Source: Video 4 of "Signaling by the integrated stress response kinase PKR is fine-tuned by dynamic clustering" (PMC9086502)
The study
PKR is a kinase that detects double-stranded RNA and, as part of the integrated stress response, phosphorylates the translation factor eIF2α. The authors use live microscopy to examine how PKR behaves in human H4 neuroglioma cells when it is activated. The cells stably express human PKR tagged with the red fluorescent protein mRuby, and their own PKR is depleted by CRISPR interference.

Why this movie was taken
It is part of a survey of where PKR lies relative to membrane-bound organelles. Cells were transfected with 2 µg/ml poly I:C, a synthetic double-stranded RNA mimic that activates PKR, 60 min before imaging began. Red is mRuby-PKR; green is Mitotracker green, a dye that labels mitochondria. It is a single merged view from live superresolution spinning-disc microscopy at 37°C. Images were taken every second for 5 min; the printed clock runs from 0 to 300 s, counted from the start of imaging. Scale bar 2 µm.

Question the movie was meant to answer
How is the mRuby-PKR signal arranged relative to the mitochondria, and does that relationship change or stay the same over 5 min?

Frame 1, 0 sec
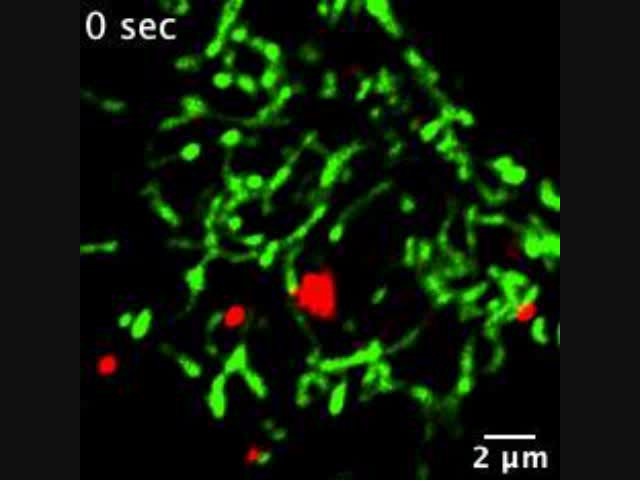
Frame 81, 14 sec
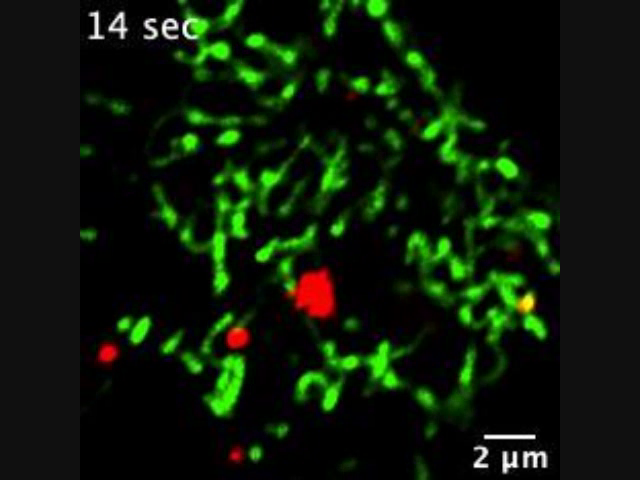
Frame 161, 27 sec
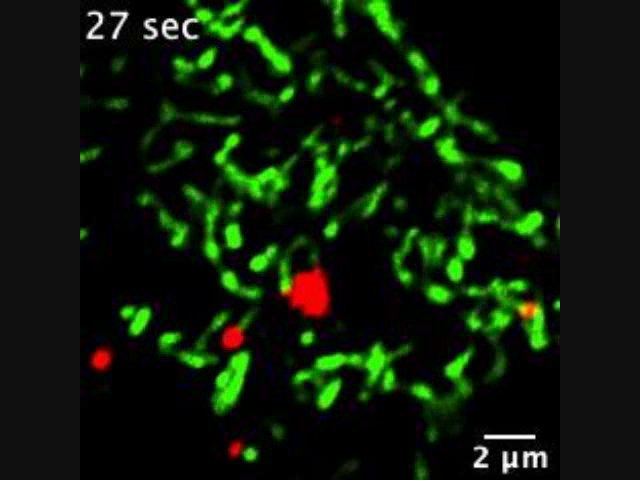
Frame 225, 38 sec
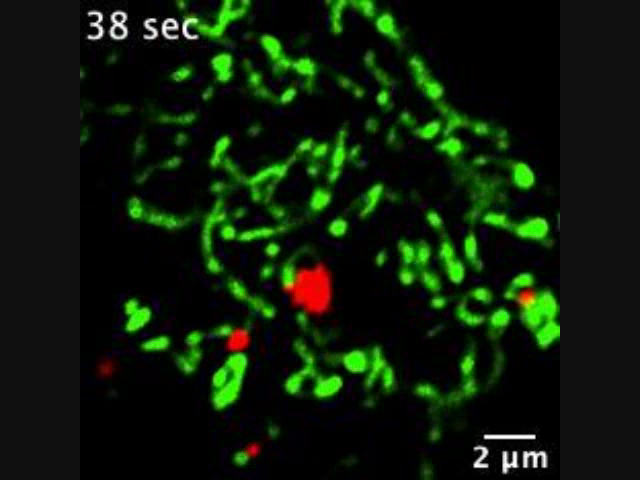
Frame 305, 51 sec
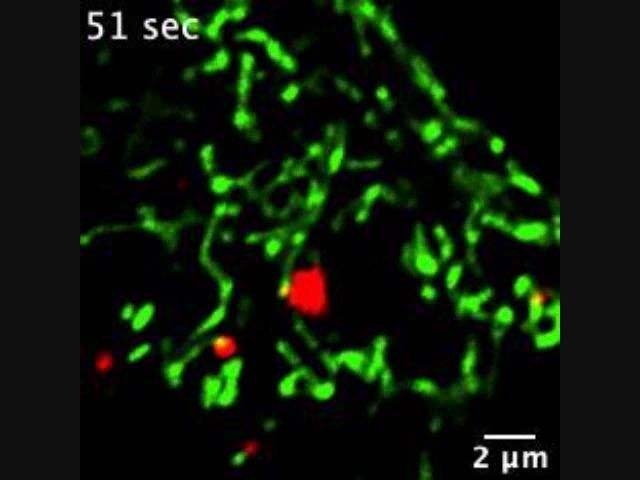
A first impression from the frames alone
The largest PKR body is angular and goes from blocky to triangular to star-shaped, while the smaller bodies stay round. Frames: the largest cluster is a ragged block at 0 s, a trapezoid by about 112-120 s, a triangle at 142 s, and has pointed corners with concave sides at 240-300 s. The mid-sized cluster stays nearly round throughout. Knowledge: surface tension rounds a liquid droplet, so concave sides and corners lasting minutes suggest a gel-like or scaffolded body, joined units, or a body pulled at its corners. Inference: large and small PKR bodies may differ in material state, perhaps because the large one is built on long poly I:C or transfection aggregates, or because ER or cytoskeleton grips its corners. Rotation, saturated display and focus could contribute.

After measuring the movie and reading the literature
One large PKR cluster stays unrounded for minutes
In one cell the biggest cluster of the stress sensor PKR stays cornered for five minutes while its outline in the imaged plane slowly changes, but the smaller cluster is too small at this resolution to show whether it is truly rounder.

PKR gathers into cytoplasmic clusters when it meets double-stranded RNA. A free liquid droplet should round up; one that keeps corners may be scaffolded, slowly merging or held. The first reader saw the largest cluster as angular and changing shape while a smaller one stayed round, and suggested different material states.

What cannot be tested comes first: there is no z-stack, poly I:C label, cytoskeleton marker or size-split FRAP. Material state and cause are therefore untested, and the claim covers one large body in one cell.

That body is not round. Circularity is 0.81 and solidity 0.93, against 0.97 and 0.96 for the mid-sized body, across four thresholds with green bleed-through subtracted; a disc scores as round. Its outline is stable over tens of seconds: neighbouring 20-second profiles correlate at 0.84-0.96, above the rotation null. It is not stable over the movie: first and last correlate at 0.09-0.41, whereas dimming alone would leave 0.88-0.97. So the change the reader saw is real in the imaged plane. My earlier evidence for a rigid body was weak, because a disc correlates almost as well. Uneven flank fading suggests tilt or sinking contributes; real remodelling remains possible.

The contrast with small bodies fails its control. Shrunk and blurred, the large body scores 0.95-0.96, and a square of the small size scores about 1.0. Roundness of the small body says little about its material.

Other movies are mixed. In the ER movie another large body stays lobed, but its outline persistence is inconsistent between thresholds. In Video 8 a 2.9 µm body is irregular while touching neighbours and then becomes round, against a rule that large means angular, although that movie's resolution would hide shallow corners.

The best account, at about even odds, is an incompletely coalesced PKR-RNA assembly relaxing slowly. It fits the source's roughly 50% immobile PKR and 3.93-s mobile pool and Corbet et al.'s mostly stable PKR in equivalent foci. Irregular shape does not itself prove a gel. Lobes did not track mitochondria.

The source prints this cell in Fig. S3B without remarking on shape, shows a heart-shaped large cluster in Fig. S2A, and its authors concede that the biophysics is unresolved. What is left as new is small: a measured non-round outline lasting five minutes in one body. Volume imaging, labelled poly I:C and size-split FRAP would decide.

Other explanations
1. Rigid aggregate or transfection complex coated by PKR, tilting out of the plane: fits uneven fading; low first-last correlation requires out-of-plane motion; hexanediol reduces clusters in the source, weakly against. About 0.2.
2. Body deformed by organelles or cytoskeleton: the left nub lies beside mitochondria, but lobes do not follow rim green (correlation -0.16; null 5-95% -0.33 to 0.29). ER and cytoskeleton not imaged in this movie. About 0.1.
3. Several touching separate bodies below resolution: V1 and V8 show touching and separation. About 0.15.
4. Bleaching, saturation or bleed-through alone: corners survive four thresholds and green subtraction, and dimming alone leaves r 0.88-0.97 against 0.09-0.41 observed. About 0.05.
Separate claim, size-dependent material state: untestable here, because a square of small size measures as round, and V8 is against a strict rule.

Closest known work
Nearest: PMC9086502 (source, passages opened): size classes, immobile pool, fusion and segregation. Left as new: only a measured non-round outline persisting for 300 s in one body.
PMC9388085 (Corbet et al. 2022, passages opened): dsRNA-induced foci fuse and split, most PKR is stably associated and dsRNA binding limits mobility; compatible mechanism, no outline measurement in the passages read.
PMC7968931 (Ma et al. 2021, passages opened): RNA-RNA interactions make irregular condensates with mobile protein; different protein and RNA; shows that irregular shape does not prove a gel.
PMC11234502 (review, passages opened): stress granules large and irregular, RNase L bodies small and spherical; no PKR-cluster shape claim in the passages read.

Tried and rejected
My own first reading, that the body is rigid and its change mostly apparent, is withdrawn: the image correlation behind it barely separates the body from a disc, and dimming alone does not reproduce the profile change. A single rotation of a rigid outline: best-rotation fits became ambiguous after 140 s (-130 to -140 degrees, r 0.71-0.78). Lobes tracking mitochondria: not above null. Small spots as resolution standard: fitted sigma 4-5 px exceeded the mid-body edge sigma of 3.0 px, so not used. V1 values before index 198 traced the drawn square and were discarded. V5 small-body medians fall late and were not used. One script failed at the concavity step and was rerun.

